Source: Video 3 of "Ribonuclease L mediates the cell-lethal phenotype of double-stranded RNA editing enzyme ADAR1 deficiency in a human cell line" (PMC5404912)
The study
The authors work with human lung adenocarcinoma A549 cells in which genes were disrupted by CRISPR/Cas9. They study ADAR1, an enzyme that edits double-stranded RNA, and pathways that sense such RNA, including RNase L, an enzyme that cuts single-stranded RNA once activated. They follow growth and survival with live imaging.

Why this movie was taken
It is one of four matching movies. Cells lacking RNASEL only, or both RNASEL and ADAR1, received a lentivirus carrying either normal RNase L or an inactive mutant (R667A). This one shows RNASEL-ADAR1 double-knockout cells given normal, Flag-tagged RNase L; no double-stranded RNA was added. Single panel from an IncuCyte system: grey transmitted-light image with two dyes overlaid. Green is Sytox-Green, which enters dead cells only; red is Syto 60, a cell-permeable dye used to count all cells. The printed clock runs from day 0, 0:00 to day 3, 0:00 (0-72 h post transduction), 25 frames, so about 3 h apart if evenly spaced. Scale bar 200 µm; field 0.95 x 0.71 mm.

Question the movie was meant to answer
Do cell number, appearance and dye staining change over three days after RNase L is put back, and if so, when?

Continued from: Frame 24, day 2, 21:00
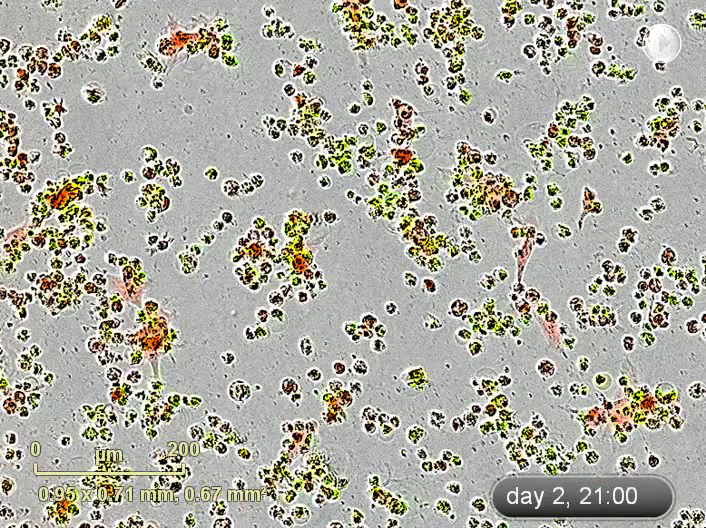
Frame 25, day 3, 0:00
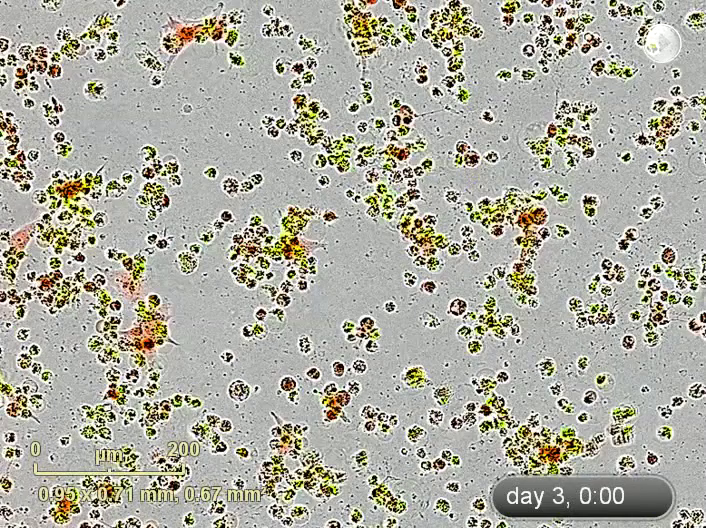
By three days, the culture is almost entirely dead remnants, and several of the last holdouts fail in this interval. The small spindle cell that was still tapered at 69 hours has lost its tail and become part of a compact, two-lobed body carrying Sytox-Green. The rounded body attached to it already carried that dye at 69 hours, so the spindle clearly rounded up but need not itself have leaked. A flat, lightly stained cell ending a broken strand is gone, and its neighbour is now packed under debris. The spread, Syto 60-rich clump nearby has left its place, and a dense, stained core appears in the adjoining clump, probably pulled there as anchors released. Sytox-Green-bearing bodies beside its old position look smeared by motion, so they are probably loose. Fine particles increase, perhaps from disintegrating remnants.

A few pale, flat cells still hold on. Across the movie, rounded bodies accumulate steadily from 18 to 48 hours, gaps open from 39, and the net parts into clumps at about 57–63. The matching R667A cells stay a closed sheet to 72 hours, with only scattered dead cells, and so do RNASEL-only cells given normal RNase L. This fits returned RNase L killing by catalysis and only when ADAR1 is missing, probably through self RNA, although RNA cleavage is not shown.

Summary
ADAR1 edits the cell's own double-stranded RNA. From other work, without that editing this RNA can activate OAS enzymes to make 2-5A, which switches on RNase L to cut single-stranded RNA. These cells lacked both ADAR1 and RNase L, so the lentivirus probably restored the missing effector to a system already primed to use it.

The cells stayed a flat, nearly confluent sheet through about 9 hours, then lost most of their Syto 60. Isolated cells condensed from 12–15 hours, at first no more often than in cells given R667A, and fragmented bodies clearly exceeded that control by 21–24. Rounded bodies kept accumulating until about 48 hours, with whole rounded cells widespread from 30–33. Gaps opened widely by 39, left a perforated net at 45–48 and parted it into separate clumps at about 57–63. The last attached cells contracted, lost their anchors and gathered dead neighbours into clumps. Rounding and condensation usually preceded Sytox-Green entry, and late blisters suggested secondary necrosis after apoptosis-like death. By 72 hours almost all cells were dead remnants, with a few pale, flat cells still attached. RNase L activity itself was not measured.

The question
Yes: all three change, and the movie shows when, to within about three hours. Attached cells fall from a near-confluent sheet (0 h) to a few survivors (72 h). Bare substrate rises from none at 27 hours to about a tenth of the field at 42, a quarter at 48 and half at the end. Appearance changes sporadically from 12–15 hours, progressively from 18, and across the field from 30–33. Sytox-Green lags, becoming widespread only after rounding. Syto 60 rises early, fades in flat cells, then concentrates in condensed ones, so it is not a simple count.

The companion movies sharpen the cause. Double-knockout cells given inactive R667A, and RNASEL-only cells given either form, stay closed sheets to 72 hours with scattered dead cells. Death on this scale therefore appears to need both catalytic RNase L and ADAR1 loss. Each condition is one field, and these movies do not show whether RNase L levels matched.

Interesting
1. Living cells gain Syto 60 by 3–6 hours, then lose most of it, chiefly between 9 and 12, before widespread death. All four conditions gain and later fade, but only these cells fade so abruptly; R667A cells hardly change from 9 to 12 hours. RNA loss through RNase L could explain the difference, though dye efflux or early injury could too. The difference is clear, its cause is not. Measure ribosomal RNA cleavage every hour from 6 to 15 hours, and block efflux pumps.

2. Rounded bodies accumulate over some thirty hours rather than in one burst, and a few cells survive to 72. Cells may each cross a threshold set by RNase L dose or 2-5A. I am confident of the staggering, less so of the explanation. Image a fluorescent RNase L with a 2-5A sensor in single cells, and vary the viral dose.

3. Late-attached cells contract against persisting anchors, and bridges fail by recoil, drawing dead neighbours into clumps. Contractility, or loss of anchorage, might speed late death. The contraction is fairly certain, its contribution to death speculative. Inhibit ROCK or myosin, and separately caspases, then compare the timing of detachment, caspase activation and Sytox-Green entry.

